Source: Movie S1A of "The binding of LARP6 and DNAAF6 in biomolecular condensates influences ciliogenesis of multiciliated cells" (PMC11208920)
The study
The authors use Xenopus laevis embryos, whose epidermis carries multiciliated cells with motile cilia, and test what DNAAF6 and its binding to LARP6 do by injecting morpholinos, with or without DNAAF6 mRNAs.

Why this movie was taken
It is one of four movies (S1A to S1D) of a bead flow assay. A stage 26 embryo is held in a clay mould, 10 µm latex beads stained with Sudan black are poured above its head region, and pictures are taken at once through a dissecting microscope with a digital camera. Single panel, no fluorescence: the large dark body is the embryo, and the small dark dots or streaks in the pale medium are presumably the beads. The authors measured beads within 200 µm of the ventral midline. From the order of the figure panels this is probably the control-morpholino embryo, but the caption does not say so. Methods give about 5 s of imaging in 15 to 20 frames; no clock or scale bar is visible in the frames supplied.

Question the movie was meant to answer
Do beads move along the surface of this embryo, and if so in which direction and how fast?

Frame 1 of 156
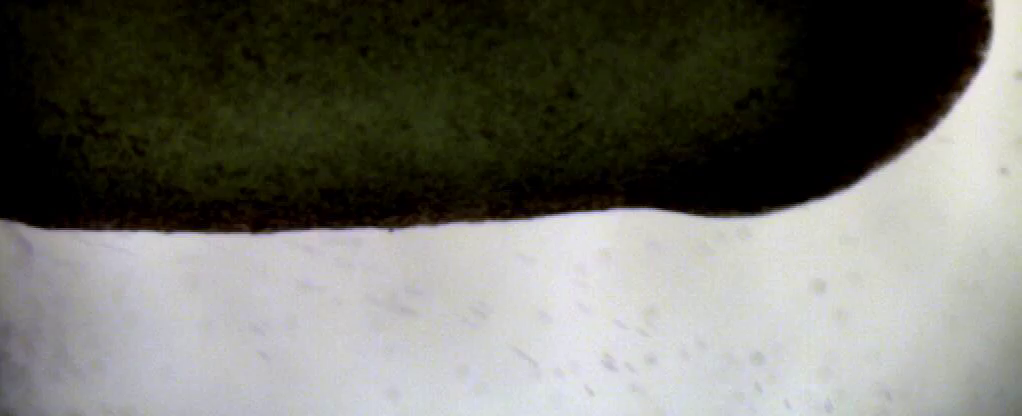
The ciliated epidermis of this Xenopus embryo is probably already moving the water around it, because many beads just off its flank are smeared into short streaks, as expected if they travelled during the exposure. At this stage, multiciliated cells are known to be scattered among mucus-secreting epidermal cells, each bearing a hundred or more motile cilia. Axonemal dyneins slide the microtubule doublets to bend each cilium, and planar polarity aligns the strokes: in normal Xenopus skin the effective stroke points toward the tail (PMC4741028). Individual cells and cilia are not resolved here; the beads report their combined output.

DNAAF6 belongs to the factors that assemble dynein arms in the cytoplasm before they enter cilia. Losing it should weaken or stop beating even where cilia form, so bead speed tests that step. If this is the control, it sets the normal flow.

Which end of the embryo is the rounded one is not settled by this frame. The shallow dip with a darker swelling beyond it could be the cement gland region, but the body is too opaque to tell. Streaks along the trunk lie oblique to the skin, while several beads nearer the rounded end look rounder, suggesting slower movement there or beads out of focus. One frame cannot give the streaks' direction, nor separate ciliary flow from currents left by pouring.

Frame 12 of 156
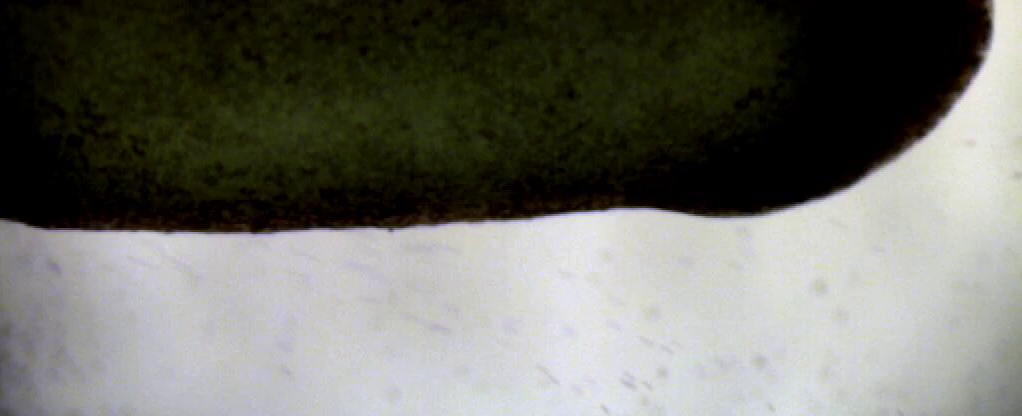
The epidermis is most likely driving a steady, directed stream: beads beside the trunk travel toward the rounded end and gradually away from the skin, along the axis of their streaks, while the embryo's outline stays fixed. Beads close to the trunk advance at least twice as far as those well out in the medium, and the fastest about four times as far. That gradient fits cilia pushing at the surface, with viscosity passing on weaker motion farther out, although a residual pouring current could add to it.

If this is a control with normal head-to-tail flow, the rounded end should be the tail, but flow alone cannot prove orientation. Several round, blurred bodies nearby move little or not at all, probably beads or debris resting outside the moving layer, so they are not evidence of weak cilia there. Beads still move past the rounded end, so the moving water extends beyond it. Sustained flow would imply that enough dynein-powered cilia are beating in coordination.

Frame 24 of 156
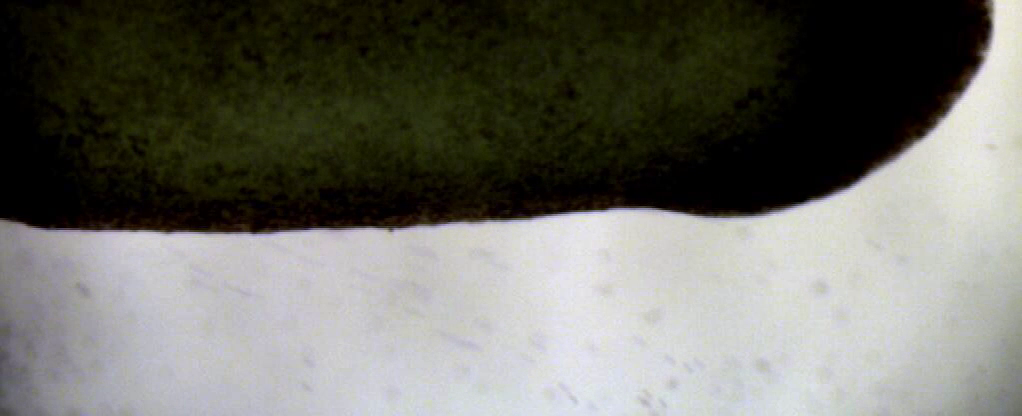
The epidermis is sustaining the stream without a clear change, which is what a field of cilia beating continuously out of phase should produce. The bead farthest up the flank makes two advances of similar size along a straight oblique path, and its neighbours keep the same general heading toward the rounded end. The motion looks jerky because each picture is held for about six frames, so the jumps are not ciliary strokes. Xenopus epidermal cilia are known to beat many times a second, so each advance probably averages several strokes.

Distance from the skin is not the only influence: the upstream bead moves about two-thirds as far per step, and more steeply outward, than streaks at nearly the same distance from the skin farther along the trunk. It probably lies at another depth, or the flow gathers speed as it passes more multiciliated cells.

A bead beyond the rounded end also advances, while the blurred bodies nearby stay put. The lack of visible slowing argues mildly against a fading pouring current, but the interval is short.

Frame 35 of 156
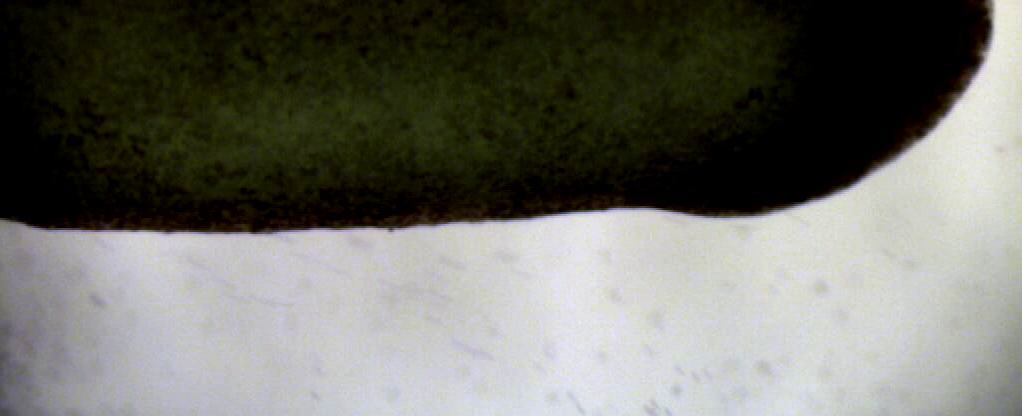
The epidermis keeps pumping in the same direction: in the single fresh picture of this interval, beads along the trunk advance again toward the rounded end with no obvious pause or reversal. Two blurred beads close to the skin travel farther and run more nearly parallel to it, while the upstream bead repeats its shorter, more oblique step and beads well out in the medium also make short, steep ones. Ciliary strokes aligned with the surface could produce this, with drag weakening the push farther out. The outward drift probably reflects the water's path between embryo and clay mould, since cilia mainly push along the skin.

Beads off the rounded end keep moving onward and away from it, so the stream passes that end rather than visibly curving around it. The longest streaks are about as long as one advance, so neighbouring beads can be confused and speeds are safest from the isolated ones. A residual pouring current is still possible, but the repeated steps weaken that idea slightly.

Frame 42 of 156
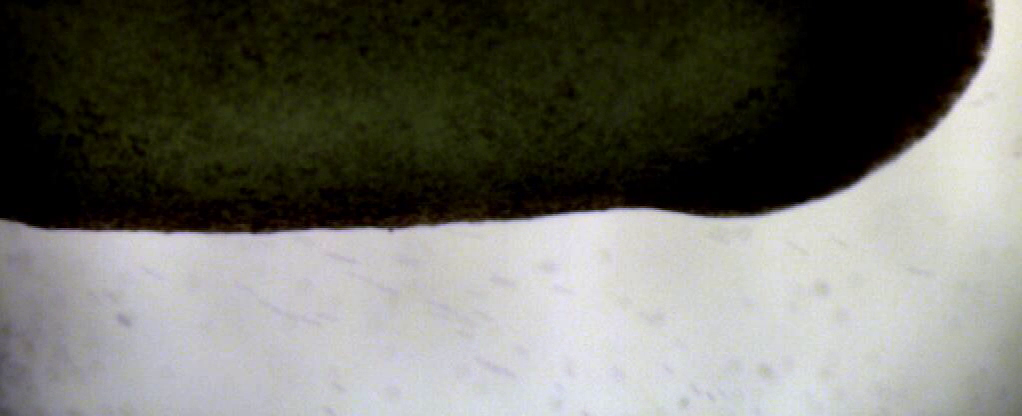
The epidermis keeps the water moving at a nearly constant rate: across two fresh pictures, individual beads beside the trunk make almost equal advances toward the rounded end, with no pause or reversal. This is the steadiness expected when many cells beat out of step, so that the pulses of single cilia average out. A decaying pouring current should slow, but two steps are too few to exclude it.

The distance effect is clearer here. Beads nearest the skin move about one and a half to two times as far per step as those farther out or upstream, and on a shallower path, fitting a drive located at the ciliated surface. The fanning-out probably comes from water entering or leaving around the embryo and mould.

One long streak farther out keeps its shape yet advances much less than its own length, so it is probably a bead chain or mucus strand rather than motion blur alone. Streak length is therefore not a safe measure of speed.

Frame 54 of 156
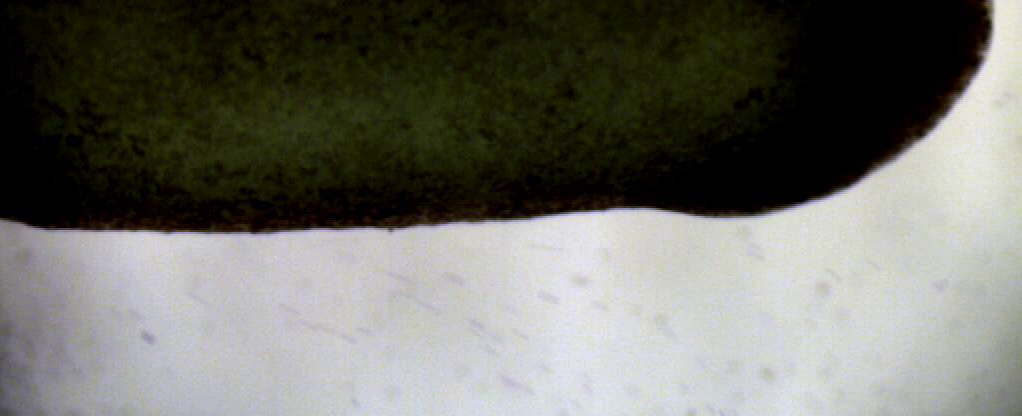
The epidermis is still pumping at an unchanged rate: single beads beside the trunk make two near-equal advances toward the rounded end, so the out-of-phase beating inferred earlier still fits and there is no sign of a pouring current dying away.

The best evidence for a drive at the skin is a faint streak hugging the trunk. If it is the same bead in each picture, it advances about twice as far per step as beads in mid-stream and three to four times as far as those well out, on a path closer to parallel with the skin. Viscous drag away from beating cilia would produce this.

Distance from the outline is not the whole story, though. One mid-stream bead lags behind neighbours lying farther out, probably because it sits at another depth. Off the dip and the swelling beyond it, some blurred clumps seem to change shape because moving beads pass across round bodies that stay almost still. The two probably lie at different depths, so a slow body here says little about whether cilia are sparse on that patch of skin.

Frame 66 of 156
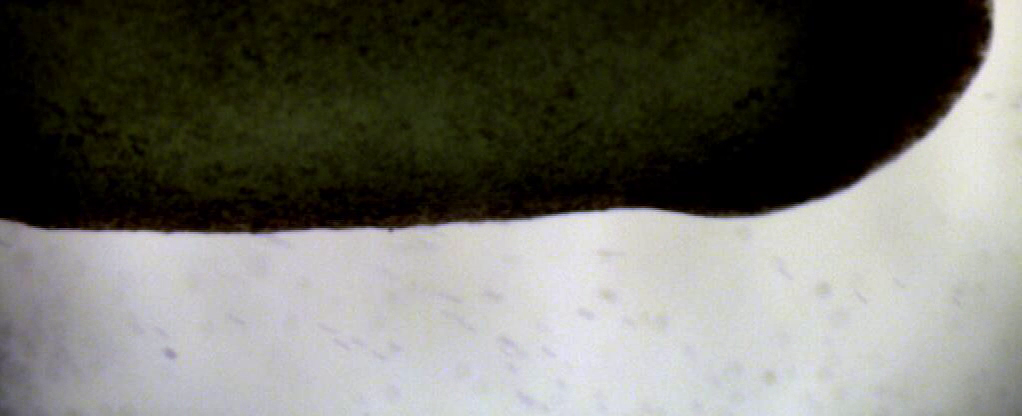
The epidermis is still driving water toward the rounded end at an essentially constant rate. The isolated upstream bead makes two nearly equal advances, and three or four mid-stream beads repeat their own step lengths closely, with no sign of a decaying pouring current.

The near-skin layer holds its lead. The faint streak hugging the trunk, if it is one bead, makes two almost equal advances as it nears the dip, each about twice those of mid-stream beads, and stays nearly parallel to the skin. Multiciliated cells are scattered, so this evenness suggests that their separate pushes merge before they reach the bead. Beyond the dip, a pair of beads that has moved clear of a round resting body advances only about half as far per step. That could mean weaker flow there, greater distance from driven skin or a different depth.

Beads just off the rounded tip also move outward, one appearing close to the body edge. They were perhaps carried over hidden skin, which would mean the stream covers more than this flank.

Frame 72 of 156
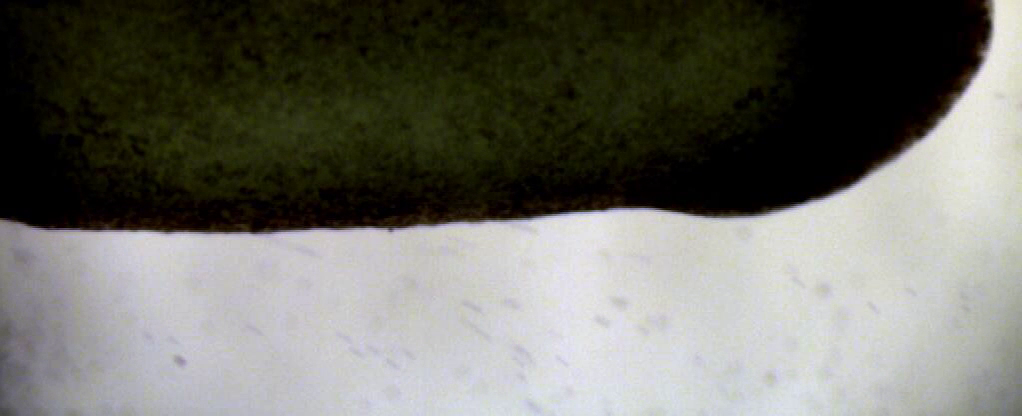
The epidermis holds the stream at much the same rate: in the one fresh picture of this interval, the isolated upstream bead makes another short step, slightly shorter as it drifts outward, and mid-stream beads go about one and a half times as far, all toward the rounded end. A mid-stream streak at least matches one nearer the skin, so depth probably matters as much as distance from the outline.

The new evidence lies at the skin itself. A thin streak now stands out at the trunk edge upstream of the dip, one step on from a faint trace still half merged with the outline, and it slants outward. The bead was probably carried over skin hidden by the opaque body, which would support a stream covering more than this flank, although a bead rising into focus would look similar. Because it slants away from the skin, the outward drift seems to begin close to the surface, perhaps as water leaves around the body's curvature.

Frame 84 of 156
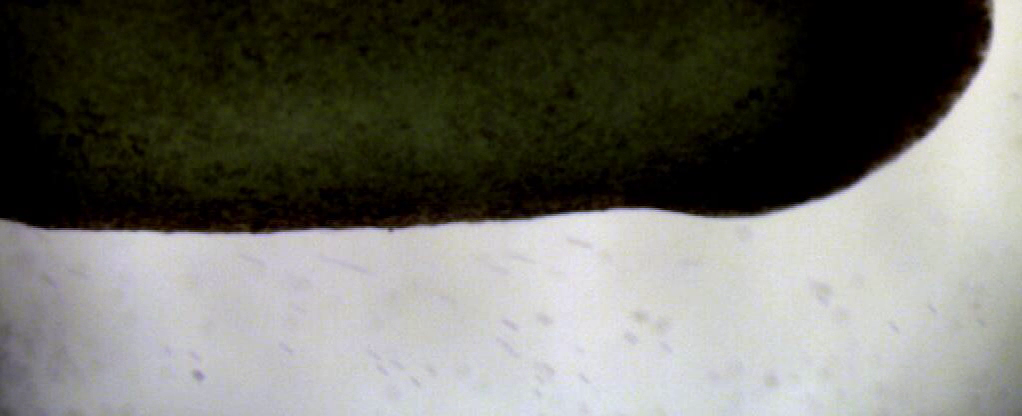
The epidermis keeps its near-skin layer moving fast and steadily. The bead that appeared at the trunk edge has now clearly separated from the body and makes two equal advances, each more than twice the isolated upstream bead's step and about one and a half times that of a typical mid-stream bead. A long streak near the skin farther upstream keeps almost the same pace. Its path is also shallower than those in mid-stream, as expected if aligned strokes push along the skin and viscosity carries weaker motion outward.

A faint streak passing the dip moves at nearly the same pace too, and runs almost parallel to the trunk. Three beads spread along the flank thus agree closely, so scattered multiciliated cells may be merging their output into a fairly even sheet along this stretch. A round body just past the dip still does not move, so it is probably resting outside the stream. The absence of any general slowing makes a fading pouring current less likely.

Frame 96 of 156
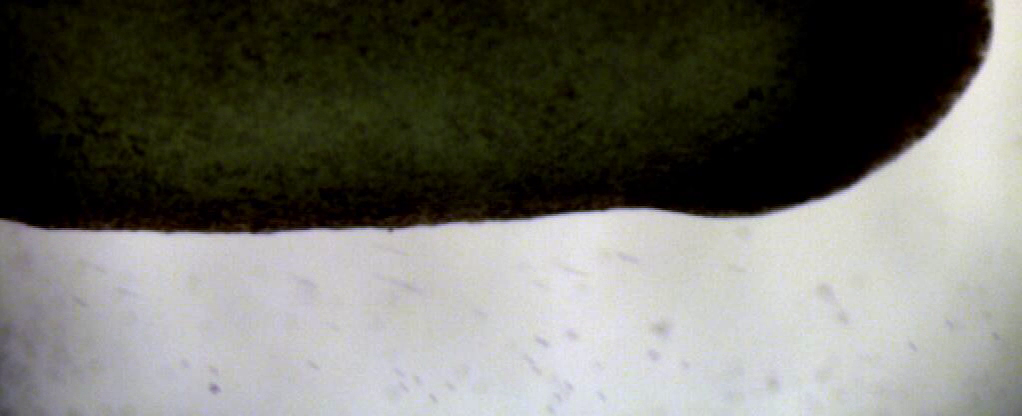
The epidermis keeps pumping at the same rate, and the strongest motion again lies closest to the skin. The bead that left the trunk edge makes two nearly equal advances, each still more than twice the isolated upstream bead's step, while typical mid-stream beads fall in between. A very faint streak now appears nearer the skin farther upstream; if it is one bead, it goes farther per step than any of these, as expected if the drive sits at the ciliated surface.

Depth also matters: beside the dip, a moving bead glides over a stationary round body without visibly being deflected, so the two probably lie at different levels. Similar overlap occurs toward the rounded end, where a nearly fixed body stays put as streaks pass. Resting bodies like these are therefore no evidence of locally sparse cilia.

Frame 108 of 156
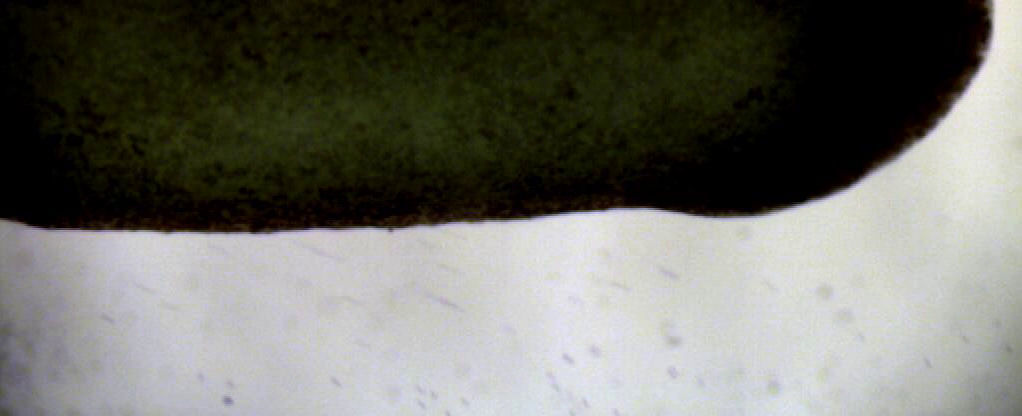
The epidermis holds the stream at a constant rate and keeps delivering fast beads from its own edge. A thin streak appears at the trunk surface, well upstream of the dip, then clears it. If it is the same bead, its advance is about two and a half times that of the isolated upstream bead and about four times that of the dark bead farthest out. A streak near the dip makes two intermediate advances, the second a little shorter. This ordering again fits ciliary drive at the skin, with viscous drag weakening motion outward. The new bead gives only a single step, so its speed is tentative.

The dark bead is the same one that started beside the trunk upstream early in the movie. It now moves at about half its first speed, and it has slowed gradually while drifting outward, so each bead's speed depends on where it has been carried.

Beads beyond the rounded end also continue outward, but in shorter steps than those beside the trunk, probably because they are farther from actively driven skin.

The overlap idea gains support: an apparently elongated body near that end resolves into two nearly fixed round bodies as a small bead moves away. They had looked joined only because the bead passed at another depth, so their immobility says nothing about local cilia.

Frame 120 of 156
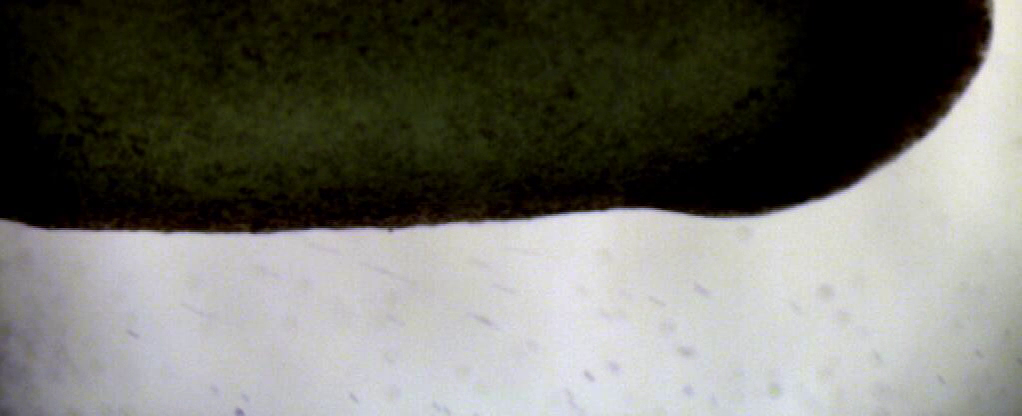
The epidermis keeps the stream steady, and the near-skin bead that gave only one tentative step can now be followed further. It makes two similar advances toward the rounded end, each about two and a half times the isolated upstream bead's step and nearly four times that of the dark bead farthest out, with mid-stream beads in between. The repeat supports the first step's speed, and the ordering still fits cilia pushing at the skin and viscosity carrying weaker motion outward.

A faint streak closer to the trunk, just before the dip, appears to advance at least as far, on a path nearly parallel to the skin. This supports strokes aligned along the surface, with the outward drift growing away from it.

Beyond the dip, a blurred bead creeps away from a nearly stationary round body that it partly overlapped. Its steps are about half those of beads nearby or less, probably because it lies at a different depth in slower water, so it need not mean weak cilia there.

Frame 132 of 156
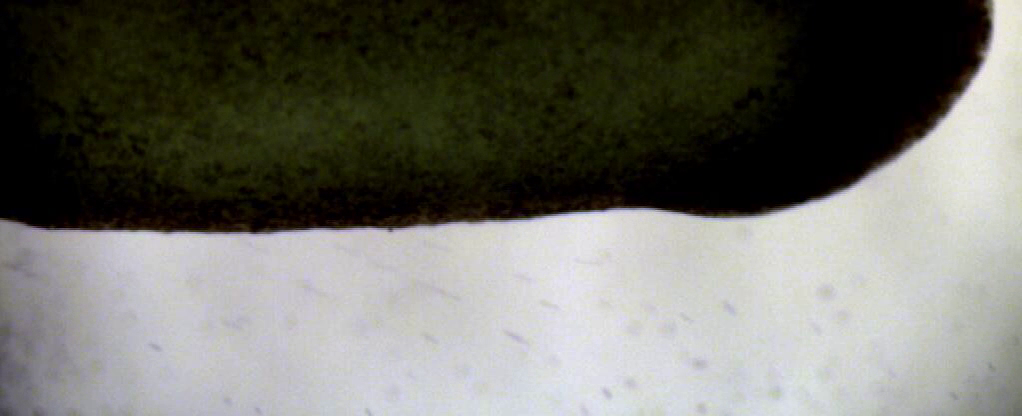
The epidermis is still driving a steady near-skin layer, and the tentative step of the faint streak before the dip is now confirmed. That bead makes two further advances, each over twice the isolated upstream bead's step, on a shallow path that takes it up beside a fixed round body near the dip. The second advance is about 15% shorter than the first, so the bead is beginning to slow as it moves away from the skin. A streak farther up the trunk moves nearly as fast but more obliquely, while the dark mid-stream streak covers only about a third more than the upstream bead. Broadly similar speeds along this stretch suggest that scattered multiciliated cells merge their pushes, which viscosity weakens outward.

Other very faint streaks show against the trunk edge and appear to keep a similar pace, so the layer is probably being resupplied with water and beads from hidden skin or upstream.

Beads beyond the rounded end move at only about a third of near-skin speed, probably because the stream spreads there, though depth could contribute.

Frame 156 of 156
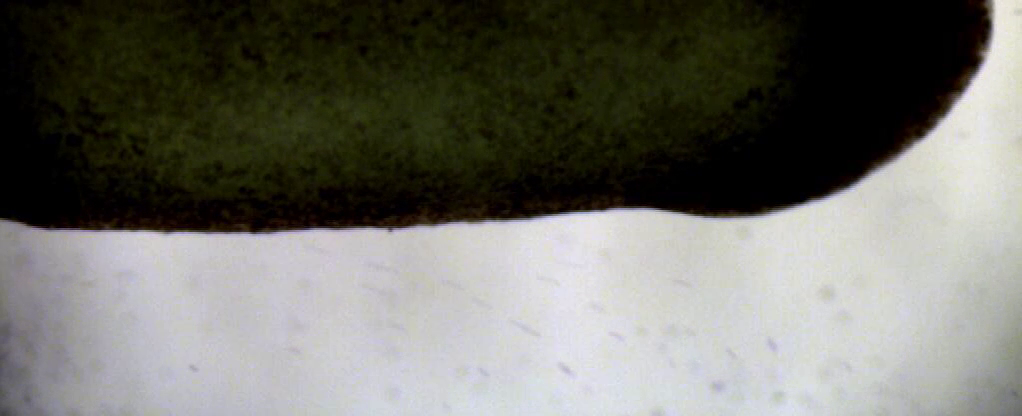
The epidermis pumps at the same local rate to the end, while individual beads lose some speed as they drift outward. The near-skin bead passes beside the fixed round body and beyond the dip, and its four advances shrink by about 30%; a second bead slightly farther out loses about a quarter. A newly arrived bead passes close to the second bead's starting place at least as fast as it did, so the slowing belongs mainly to position, not to tiring cilia or a dying pouring current. Moving away from ciliated skin, together with spreading of the stream, probably explains it.

The movie thus shows sustained, one-way transport toward the rounded end, averaging about twice as fast near the skin as at the isolated upstream bead. Coordinated, dynein-powered beating is the likeliest cause, as expected in a control. Absolute speed, body orientation and DNAAF6's contribution need calibration, landmarks and the companion embryos.

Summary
The epidermis appears to act as a distributed pump. At this stage, known multiciliated cells carry dynein-powered cilia whose aligned strokes push water along the skin, and viscosity passes weaker motion outward. The cells themselves are not resolved.

Beads streamed beside the trunk toward the rounded end by frame 12 and continued to frame 156, roughly 5 s by the Methods, without pause or reversal. Near-skin beads moved about two to two and a half times as far per picture as isolated upstream beads (frames 84 to 132; not the same upstream bead throughout). Beads emerged at the trunk edge around frames 66 to 72 and 102 to 108.

The flow was steady in place but not along a bead's path. The dark upstream bead slowed by about half, from beside the trunk at the start to frame 114, and from frames 132 to 156 two near-skin beads lost about a quarter to 30%. Followers crossing the same places later were about as fast, and average near-skin speed did not fall, so position sets speed. Some round bodies beyond the dip creep slowly along the stream, while others stay put.

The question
Largely answered for this embryo. Beads move along the trunk toward the rounded end, and obliquely away from the skin (frames 12 to 156). In normal Xenopus skin the effective stroke points to the tail (PMC4741028), which would make that end the tail, but the movie shows no certain landmark.

Absolute speed is a crude estimate. In-focus 10 µm beads in the companion movies give a scale if magnification is equal; with an interval of about 0.2 to 0.3 s, near-skin flow is perhaps 150 to 400 µm/s. A bead assay in control Xenopus tadpoles gave a mean of 592 µm/s (PMC12155070), so the order of magnitude is reasonable.

The companion movies, framed alike, help. Near-skin beads move at least ten times more slowly per picture in S1B and S1D, still toward the rounded end, and at roughly two-thirds of this speed in S1C. Such contrast in the same assay, with no decay here, argues strongly against a pouring current and for ciliary drive. It would fit a control and a rescue against two embryos with poor beating, but the captions at hand do not name the treatments, so DNAAF6's role cannot be read from this movie alone.

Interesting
First, the stream leaves the skin obliquely and beads slow as they go. The dark bead covers about a quarter less distance per picture between frames 72 and 108 than between 35 and 72. Water may be leaving around the body's curvature, or the strokes may have a component across the body axis. Sure of the pattern, unsure of the cause; track beads in three dimensions, with and without the mould.

Second, beads appear at the trunk edge, suggesting that hidden skin also pumps and feeds this flank. In S1B to S1D, faint beads can be seen crossing in front of the body, obliquely toward the outline, so this is more likely than beads rising into focus. Moderately sure; light the body so that beads over it can be tracked.

Third, beads beyond the rounded end move at about a third of near-skin speed (frame 132). Fewer multiciliated cells there, different stroke alignment or simple spreading could explain it. Low confidence in any ciliary difference; compare a flow map with acetylated tubulin staining of the same embryo, plus high-speed imaging of stroke direction.

